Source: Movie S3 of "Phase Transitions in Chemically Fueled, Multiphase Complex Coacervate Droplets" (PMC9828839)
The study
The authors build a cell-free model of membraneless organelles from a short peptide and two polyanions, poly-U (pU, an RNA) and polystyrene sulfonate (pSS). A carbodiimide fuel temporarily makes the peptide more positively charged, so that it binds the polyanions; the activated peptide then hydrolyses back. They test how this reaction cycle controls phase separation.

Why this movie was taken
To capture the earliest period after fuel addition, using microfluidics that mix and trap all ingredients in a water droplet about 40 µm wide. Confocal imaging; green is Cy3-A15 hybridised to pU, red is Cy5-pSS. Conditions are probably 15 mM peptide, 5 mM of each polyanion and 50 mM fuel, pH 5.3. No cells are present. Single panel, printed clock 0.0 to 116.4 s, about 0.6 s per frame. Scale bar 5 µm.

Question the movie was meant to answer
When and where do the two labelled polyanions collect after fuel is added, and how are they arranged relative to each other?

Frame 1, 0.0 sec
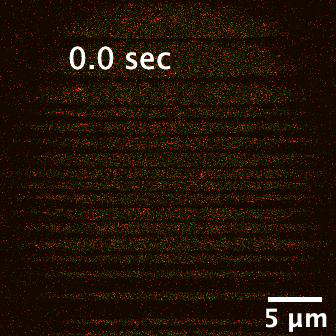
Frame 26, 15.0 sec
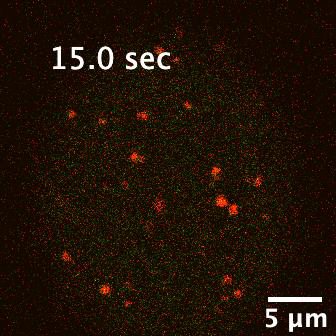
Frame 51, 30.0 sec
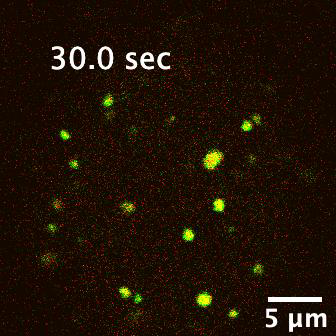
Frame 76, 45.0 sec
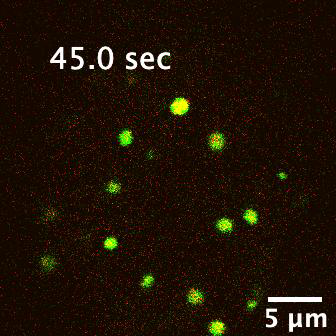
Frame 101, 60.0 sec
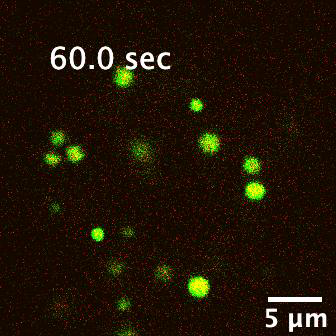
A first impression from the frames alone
PSS condenses within about 1 s, then pU enters almost synchronously after a lag. Seen: Cy5-pSS foci are clear by 1.2 s. Cy3-pU rises only weakly from about 6 to 16 s, then most foci of different sizes become strongly double-labelled between 16.2 and 22.8 s while diffuse pU falls. Simple adsorption would give a gradual rise, so the lag and shared onset suggest a threshold. Inference: activated peptide first titrates pSS, and RNA is recruited once pSS is near charge balance. A delayed entry of the Cy3-A15 probe rather than of pU itself remains possible. Clock zero may also come slightly after true fuel contact.

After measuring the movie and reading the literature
Droplets gather one polymer, then RNA enters together
In one water drop, tiny droplets of a synthetic polymer appear within one to two seconds and take up only a little RNA, until about 16 seconds, when bright and faint droplets begin filling with RNA at nearly the same time, as expected if a shared chemical threshold had been crossed.

What could not be tested comes first. Only one water drop is available for the first 30 s: none of the five other movies opened covers it, and five stayed unopened. No dose series with both polyanions, covalently labelled pU or early peptide measurement exists in what I read. The cause is therefore inferred.

The observation itself holds. Cy5-pSS foci are visible by 1.2-1.8 s. Cy3, reporting pU, builds slowly: in foci of constant red brightness green/red rises from 0.06 at 1.8 s to 0.25 at 16.2 s. Uptake then steepens 9-14-fold, with breaks at 15.7-16.3 s in 4 of 4 brightness classes and at 16.0 s in the diffuse pool. The faintest class is poorly constrained (15.1-25.6 s). Red detections carrying green go from about 74 of 127 at 15.6 s to 116 of 121 at 20.4 s, so the change is a sharp acceleration rather than an all-or-none entry. During the rise only 15 of 617 green detections lack red, increasing to 22 of 273 after 30 s. The break precedes green saturation, and constant bleed-through cannot raise the ratio.

A shared break suggests a condition common to this drop, most simply activated peptide reaching the pU threshold. The published affinities and phase diagram predict the order. The first reader's narrower mechanism, titration of pSS to near charge balance, is not supported: about 74% of diffuse Cy5 signal remains at 15.9 s, without a break, though floor and bleaching limit that test. Late probe entry is unlikely but untested this early; the authors' control is at 22 min.

A modelled cycle takes 14-18 s from 0.1 to 0.9 mM activated peptide and 38-57 s from 0.1 to 2.0 mM. The observed gap of about 15 s fits the passive onset of a pU phase better than the quoted shell threshold. Against this, my rebuild missed the published peaks before tuning, and a visibility threshold near 0.6 mM, as in the sister study, would push the break above 1.0-1.3 mM. I give this reading 25%.

The main result is in the source paper: pSS within a second, pU shell just over 20 s, stills in Fig 2f, separate critical concentrations. The same laboratory had shown threshold-timed nucleation for pSS alone. What remains is a finer time course from one drop, of modest interest.

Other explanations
1. pSS must first be titrated to near charge balance (first reader's mechanism), about 8%. For: in pSS-only drops, more pSS delays nucleation. Against: about 74% of the diffuse Cy5 signal remains at 15.9 s with no break, and pU already loads slowly before 16 s. Uncertain Cy5 floor, free label and bleaching weaken this test.

2. Purely gradual accumulation of pU, about 3%. For: slow loading before 16 s, and 74 of 127 detections over the cut-off by 15.6 s. Against: linear SSE is 2.3-9.5 times the hinge SSE in 4 of 4 classes. A smooth acceleration fits less badly (quadratic 1.2-2.1 times) and is not firmly excluded.

3. Delayed entry of the Cy3-A15 probe rather than pU, about 5%. Against: the authors' A15/U15 control, but made at 22 min. Untested in the first 30 s.

4. Bleed-through, saturation, scaling or focus, about 2%. Against: green/red rises more than 6-fold at constant red, diffuse Cy3 falls, the break precedes green clipping.

5. Mixing or flow event at 16 s, about 2%. Against: diffuse green looks even before the break and red shows no break.

6. pU nucleates separately, then fuses with pSS droplets, about 5%. Against: 15 of 617 green detections lack red at 18.0-27.6 s. For: 22 of 273 at 30.0-34.8 s; sub-resolution nuclei would be missed.

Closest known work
Nearest: PMC9828839 (source, opened). Same experiment, order, near-identical times and threshold explanation. Left over: a per-focus time course with slow loading, a break at about 16 s, and a similar break time across brightness classes, in one drop.

PMC9400878 (opened): same laboratory, same peptide and trapping method, one polyanion at a time. pSS nucleation time falls from 0.67 to 0.23 min from 10 to 30 mM fuel at a constant modelled 0.61 mM anhydride, and rises with pSS. Same threshold clock; no second polyanion joining formed droplets.

PMC7560875 (opened, passages): fuel-driven pU-only droplets; no pSS competition.

PMC7870978 (opened, passages): RNA and a protein compete for one arginine-rich partner and demix; RNA is added by hand, no chemical clock.

PMC12462745 (search result only, not opened): two external stimuli turn single-phase into multiphase coacervates.

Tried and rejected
Single-focus tracking was not attempted (large steps in 0.6 s); brightness classes replaced it. Red brightness mixes size with focus depth, so size independence is not shown. Onset from diffuse Cy3 alone was too weak on its own (hinge and quadratic nearly tie). The published rate constants gave peaks of 1.9 mM (k1 0.05, 50 mM fuel) and 1.1 mM (k1 0.1, 15 mM fuel), below the published peaks, so k1 was tuned to the 50 mM peak. A search for separate pU droplets found few.

